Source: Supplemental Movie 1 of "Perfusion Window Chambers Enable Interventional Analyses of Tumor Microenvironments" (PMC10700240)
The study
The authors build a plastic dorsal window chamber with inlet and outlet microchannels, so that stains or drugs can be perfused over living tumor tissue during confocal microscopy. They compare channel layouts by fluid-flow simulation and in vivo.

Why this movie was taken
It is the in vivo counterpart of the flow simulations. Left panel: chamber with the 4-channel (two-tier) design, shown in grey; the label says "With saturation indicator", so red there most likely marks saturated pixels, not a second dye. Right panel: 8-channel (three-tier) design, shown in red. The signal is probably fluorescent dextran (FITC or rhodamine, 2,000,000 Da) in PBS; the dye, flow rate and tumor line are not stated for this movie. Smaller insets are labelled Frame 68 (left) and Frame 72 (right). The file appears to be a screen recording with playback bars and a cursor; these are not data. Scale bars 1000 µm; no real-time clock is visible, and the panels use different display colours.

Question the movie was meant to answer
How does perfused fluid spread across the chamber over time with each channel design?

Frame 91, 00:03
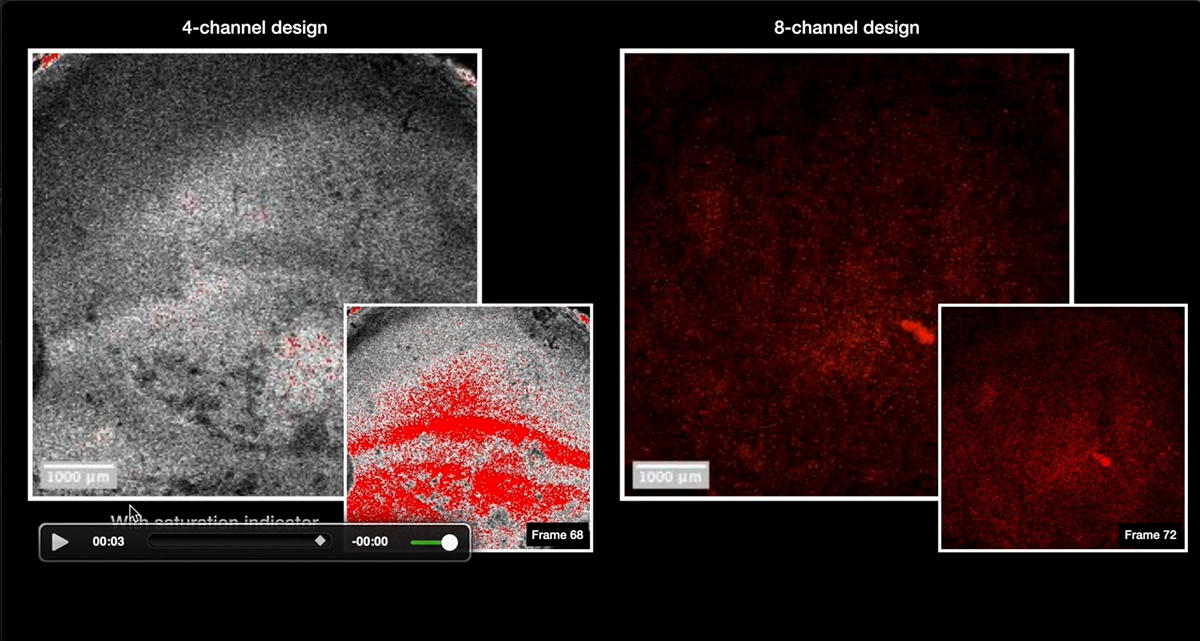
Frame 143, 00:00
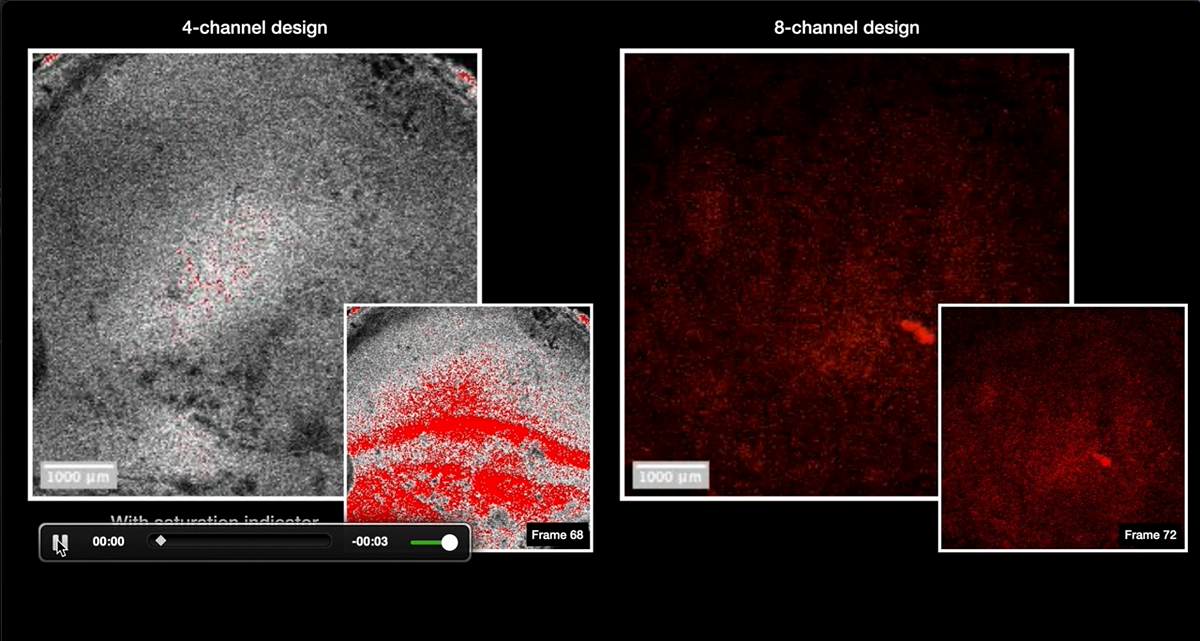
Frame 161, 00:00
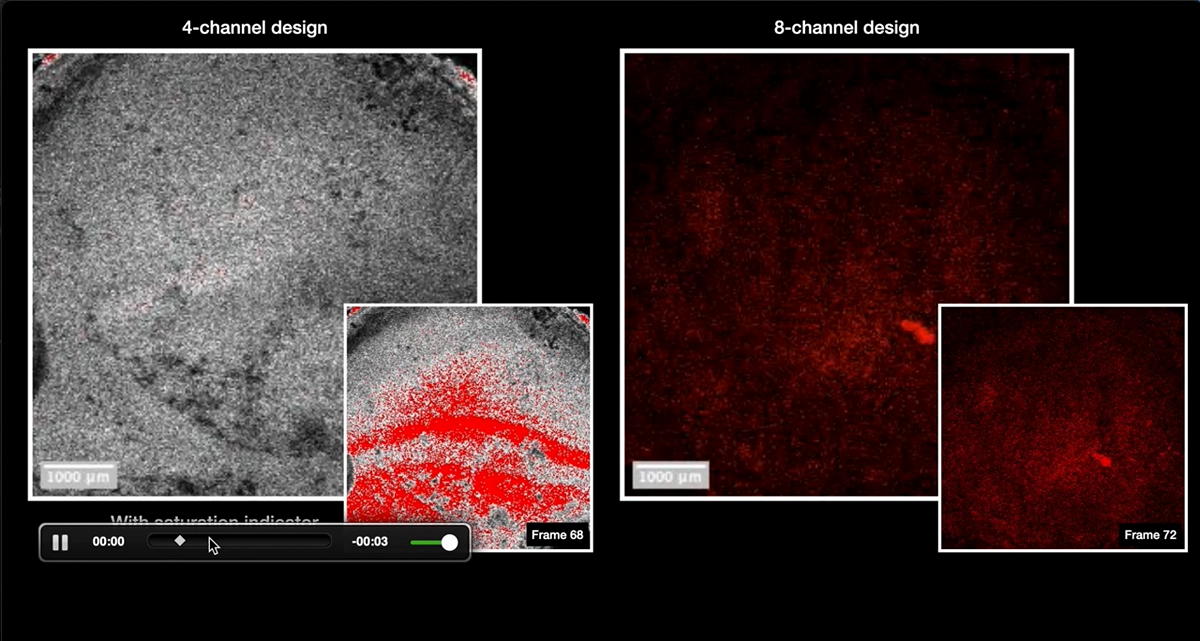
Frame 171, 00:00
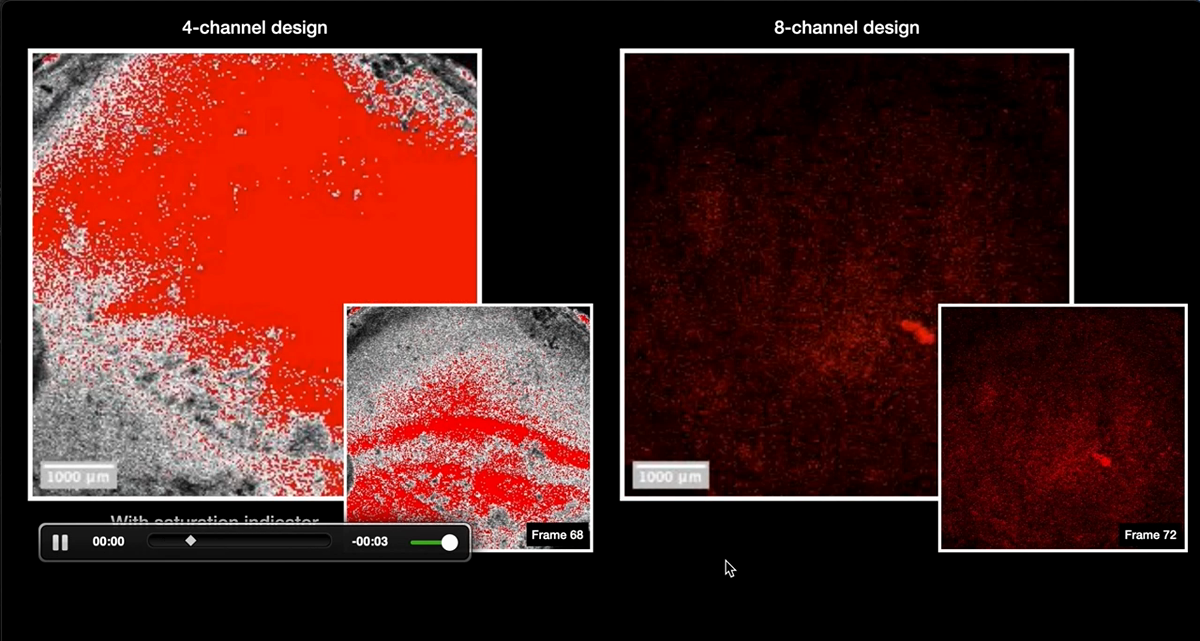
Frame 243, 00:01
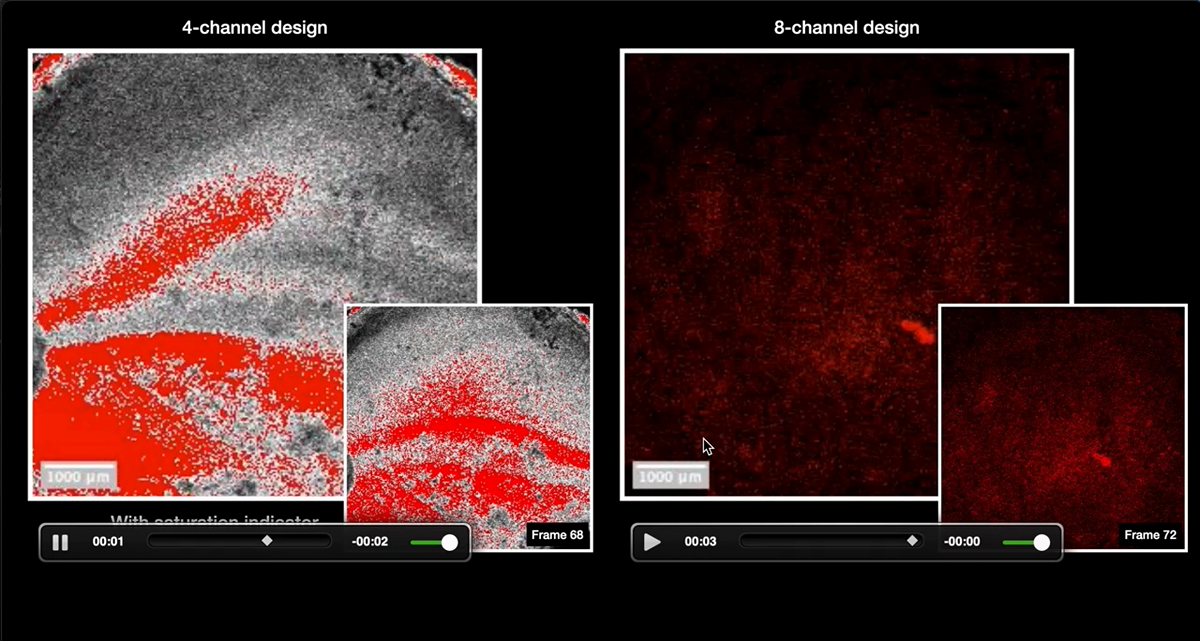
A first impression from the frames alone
Tracer enters as a broad tongue but is cleared by narrow fingers. Seen: filling advances as one wide saturated tongue, whereas clearing begins as several narrow unsaturated fingers from the same side and leaves a tapering dyed band. Established: a less viscous fluid displacing a more viscous one in a thin gap can finger, while the reverse displacement is stable. Inference: if the very large dextran made the bolus more viscous than the clear perfusate, filling would be smoother than washout, and a simulation using one viscosity would miss it. Unequal arrival from separate channels is a strong alternative, and clipping can exaggerate the asymmetry.

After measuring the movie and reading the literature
Dye rinses out in lanes, probably inlet streams
In one recording of the 4-channel chamber the dye arrives mostly as one tongue and rinses out along several lanes; the dye is probably too dilute for a thickness difference to cause this, so uneven inlet streams are more likely, though nobody has tested why filling and rinsing differ.

The cause is untested: there is one 4-channel recording, with one fill and one rinse, saturated for much of its length, and no measurement of viscosity. The paper's other two movies cannot show the effect.

What is seen is a moderate difference. Dye enters from the right mostly as one wedge and covers the view within frames 167-175. Rinsing opens several clear lanes from the same side and leaves an oblique dyed band. Counting columns with two or more separate converted stretches, fill frames give 5, 12 and 1 of 20, and rinse frames 4, 10, 10, 17 and 16 of 20. Matching for converted area keeps the difference in most comparisons, though ranges overlap. The fill is therefore not a single smooth tongue.

The proposed cause is that very large dextran thickens the bolus. The Methods give only 40 ug/mL, which by textbook intrinsic viscosity raises viscosity by about 0.2-0.3%; I found no paper here with the value. A published simulation of a stable front and fingered rear used a log viscosity ratio of 2. The 8-channel panel, if perfused with the same fluids, shows the opposite sign: fill 4-14 of 20 columns, rinse 0-9. On the other side, streak tips advance and divide the field more as they go, as fingers would. I leave this reading about 5%.

The likelier cause is uneven flow from few inlets. The authors simulated more channelling in the two-tier design and say that the movie agrees, and they plot only about 75% of channels open in cleaned 4-channel parts. Two lanes hold lateral position at x=360 in 8 of 8 frames, but lanes elsewhere wander or drop out, and spacing matches my rough channel pitch at x=360 but not at x=300.

Why the rinse is more divided is not explained. A passive simulation gives slower rinsing but not more lobes, and coarse sampling does not account for the area-matched difference. Rinse lanes do not retrace fill lanes and dye returns three times, which would fit a changed inlet split after the pump stop, but the 8-channel patterns do correlate.

What remains beyond the source paper is a small, unrepeated difference. Repeat runs without saturation, without a pump stop and with viscosity-matched rinse would decide it.

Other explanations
Each is untested by experiment. (1) Viscous fingering from dextran, about 5%. For: more lobes in wash than fill is the expected sign, the tips advance and run number grows downstream. Against: Methods give 40 ug/mL of 2 MDa dextran. With intrinsic viscosity about 50-80 mL/g (established knowledge; checks found no paper giving it) the excess viscosity is about 0.2-0.3%, log ratio near 0.003, against R=2 in a published simulation. The 8-channel panel has the opposite sign. Both points assume the protocol concentration applies to this clip, which is not labelled. (2) Clipping, threshold or sampling as the main cause of the asymmetry, about 15%. For: fill is caught in 4-5 source frames, and the two phases show opposite tails of a saturated signal. Against: streaks appear in unsaturated grey levels and at matched area. (3) Tissue relief steering flow, about 5%: lower spotted tissue fills and clears late, but fixed relief alone should act on both phases. (4) Temperature or density change at restart, about 5%: no data.

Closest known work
Nearest: PMC10700240 (source, opened): same movie, reports channelling by channel number. What is left as new is only the modest fill/wash difference in lane number, in one recording. PMC10036925 (opened): for a more viscous finite slice the rear interface fingers; same pattern as the first reader's idea, but simulated at R=2 against about 0.003 estimated here. PMC7722355 (opened): fast and slow lanes arise with equal viscosity in layered media; a simulation of porous layers, not a chamber. PMC3029276 (opened): inlet design for uniform perfusion; no fill/wash comparison in the passages read. PMC4129156 (not opened, abstract only): simulated branching inlets for uniform flow.

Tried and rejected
My earlier statements that the streaks do not advance and that the 8-channel panel has no lobes were too strong: tips advance, and that panel has lobes in both phases, more in the fill. Fill-to-wash lane match: best r 0.23, reached or beaten by 20% of shifts. Whole-field arrival correlation rho 0.53 falls to 0.23 (upper field) and 0.06 (upper right) after a quadratic position fit. Simulation reproduces slower washing but not the lobe asymmetry. Clear fluid ahead of the dye (161-165) enters as a broad dark wedge, but its contrast is too faint to be a control. One script failed on an index and was rerun.

